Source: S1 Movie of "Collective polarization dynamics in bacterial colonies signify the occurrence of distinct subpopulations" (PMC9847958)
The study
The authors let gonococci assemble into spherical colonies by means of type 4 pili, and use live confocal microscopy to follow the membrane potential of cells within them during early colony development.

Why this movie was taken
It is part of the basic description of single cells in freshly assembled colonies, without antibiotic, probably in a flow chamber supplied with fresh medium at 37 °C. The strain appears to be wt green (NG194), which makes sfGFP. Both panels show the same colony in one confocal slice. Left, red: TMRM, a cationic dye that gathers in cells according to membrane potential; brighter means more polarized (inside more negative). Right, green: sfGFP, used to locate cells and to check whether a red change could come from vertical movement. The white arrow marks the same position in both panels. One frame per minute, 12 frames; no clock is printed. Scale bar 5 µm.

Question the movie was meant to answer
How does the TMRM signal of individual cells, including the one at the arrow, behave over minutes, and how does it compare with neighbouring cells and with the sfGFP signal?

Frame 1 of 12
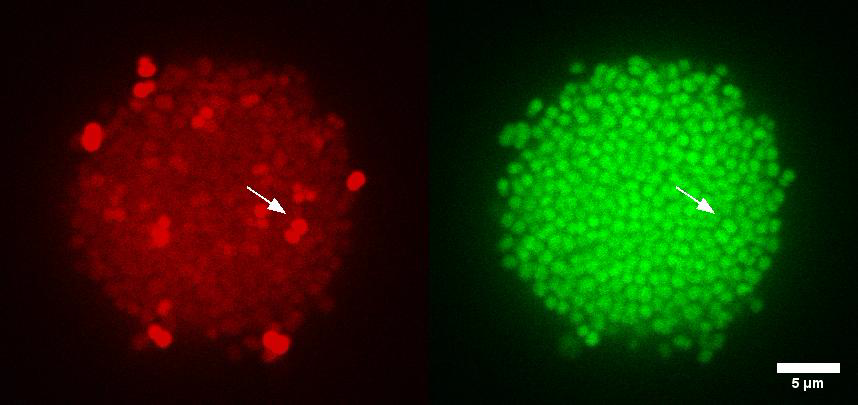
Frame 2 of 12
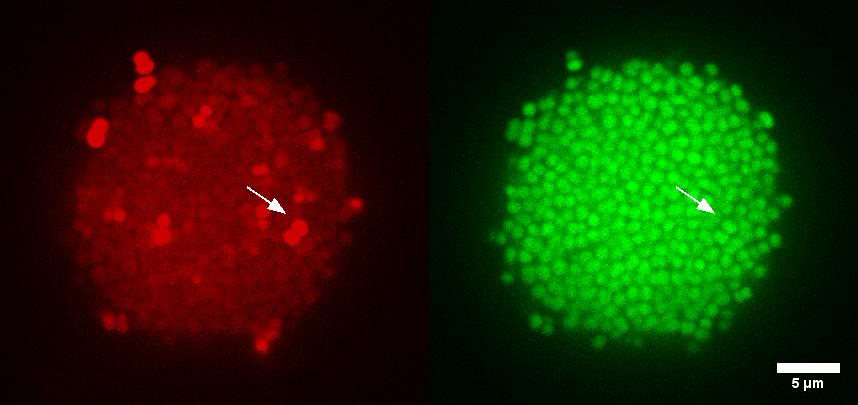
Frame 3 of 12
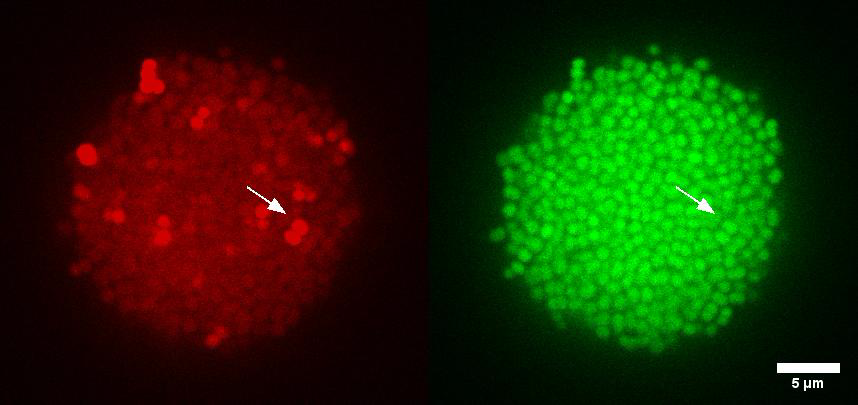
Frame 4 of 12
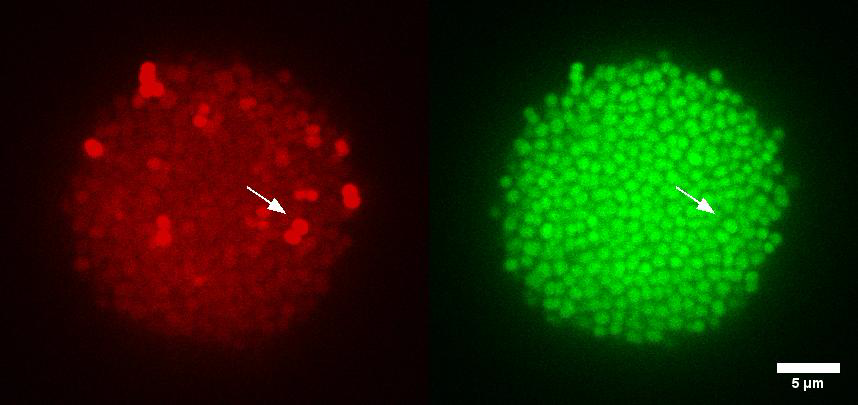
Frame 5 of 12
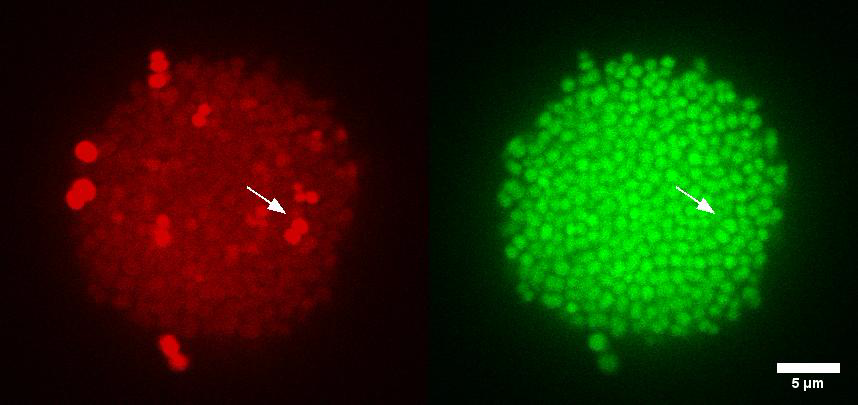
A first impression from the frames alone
Possible slow off-on cycle: a site that loses a TMRM-rich pair at frame 4 holds a TMRM-rich cell again from frame 10. Seen: a moderately TMRM-rich pair is here in frames 1-3 and gone in frame 4. A weak spot is visible at nearly the same position in frames 5, 6 and 9, and a clearly TMRM-rich cell sits there in frames 10-12. The notes treated the loss and the gain as separate events. The nearby central pair hardly moves, so the site is fairly comparable over time. Inference: one cell may have depolarized for about six minutes and then repolarized, much longer than the arrowed dip, so low states could have widely different durations. Movement of different cells through the same place remains a strong alternative.

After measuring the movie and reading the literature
Apparent off-on cell is probably cell rearrangement
A bacterium that seemed to lose its electrical charge for about six minutes and regain it cannot be followed as one cell, because its neighbours rearrange when the signal drops and returns, so cells moving in and out of the image slice is the likelier cause.

The test that would settle this, a z-stack around the cell, does not exist for this movie, and the substitute, following the cell in sfGFP, is ambiguous. The claim is therefore narrow: one site, one movie, and no support for a six-minute depolarization.

The red sequence is real. A TMRM-rich spot near the far flank is bright in frames 1-3, weak in 4-9 and bright in 10-12. It does not vanish: a weak peak persists in 12 of 12 frames. Its left partner does not return as a bright cell.

sfGFP should stay level if a cell stays in place and only depolarizes. Under the red spot it instead falls to x0.81 at frame 4, and the frame 9-10 rise, taken in reverse, is x0.83; 281 stable comparisons span 0.89-1.07. The neighbourhood also rearranges and partly returns: frames 1-3 match 10-12 at 0.64 but 4-9 at 0.40, a return equalled by 2.8% of 143 sites. Patch matching at the site drops from 0.91 (frames 2-3) to 0.52 (frames 3-4), below the 5th percentile of 60 patches, whereas the arrowed cell keeps 0.92 through its dip. That cell is the positive control: its red falls from 1.78 to 1.07 with green flat.

Several measurements go the other way. A green cell lies near the site in every frame. In frame 4 it is only 3 px from the frame-3 cell, undimmed, with red/ring falling from 1.61 to 1.11; if it is the same cell, it lost TMRM in plane. Green is dim in frames 5, 6 and 8, but well formed though offset from the red spot in 4, 7 and 9. The left partner's green did not fall as its red did. The red drop from frame 6 to 7 came with normal green, and green recovered before red in frames 8-9. Red-green correlation is common elsewhere.

On balance, rearrangement of cells through the slice is the best explanation, about 70%; a pure six-minute depolarization about 12%; a mixture about 16%. Movement of cells inside gonococcal colonies, greater near the edge, is known, but its role here is inferred.

The nearest known result is the source paper, which reports 1-2 minute events with flat sfGFP and names vertical movement as the confound. Figs 1 and 2 and S1 Text Figs i-iii do not show this site. The two other movies cannot test it.

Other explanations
1. One cell depolarized for about 6 min (reader's inference), about 12%. For: frame-4 green cell 3 px away with undimmed green and low red; weak spot persists in 12 of 12 frames. Against: dim green in frames 5, 6, 8; patch match lost at 3->4; red residual offset from the green cell in 4, 7, 9.
2. Mixture: rearrangement plus some real change, including a lasting TMRM loss of the left member (nearest frame-4 green cell 107,206, 5.8 px away, green higher, red/ring 1.44->1.17), about 16%. Left patch match is only 0.51, so identity is not secure.
3. Same cell returning versus a different cell arriving: both lie inside the best explanation and cannot be separated. The layout return favours the same cell; the unreturned bright partner favours exchange.
4. Global drift, focus, bleaching or compression, under 2%. Red means 96-101 and area 65494-67516 px are steady; central pair red/ring stays 1.50-1.69; other regions show no return.

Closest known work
PMC9847958 (opened; source): nearest; 1-2 min dips with constant sfGFP in this movie. Here sfGFP under the spot is not constant. PMC7877761 (opened): T4P-driven cell motility inside gonococcal colonies in a confocal plane, greater near the edge; no potential. PMC8132470 (opened): model with more motile boundary cells; no potential. PMC11928028 (opened): E. coli potential spikes under blue light. PMC3691265 (opened): TMRM and pilus speed in gonococci; no single-cell blinking in passages read. Nothing is left as new beyond an untested possible longer low state.

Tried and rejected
Red-green correlation as sole proof: too common elsewhere. My earlier claim that most low frames show red over a gap, including frame 5: withdrawn; a check finds a dim green peak there, and only frames 4, 7 and 9 show a clear offset. Green measured under the red peak understates green when the cell is offset; remeasured at green peaks. Global focus shift: no return in other regions. Red-into-green leakage: rejected by the arrowed dip. Neighbour at (143,206) brightens at frame 10 with green x0.96 in reverse, a possible real event or rearrangement, not pursued.

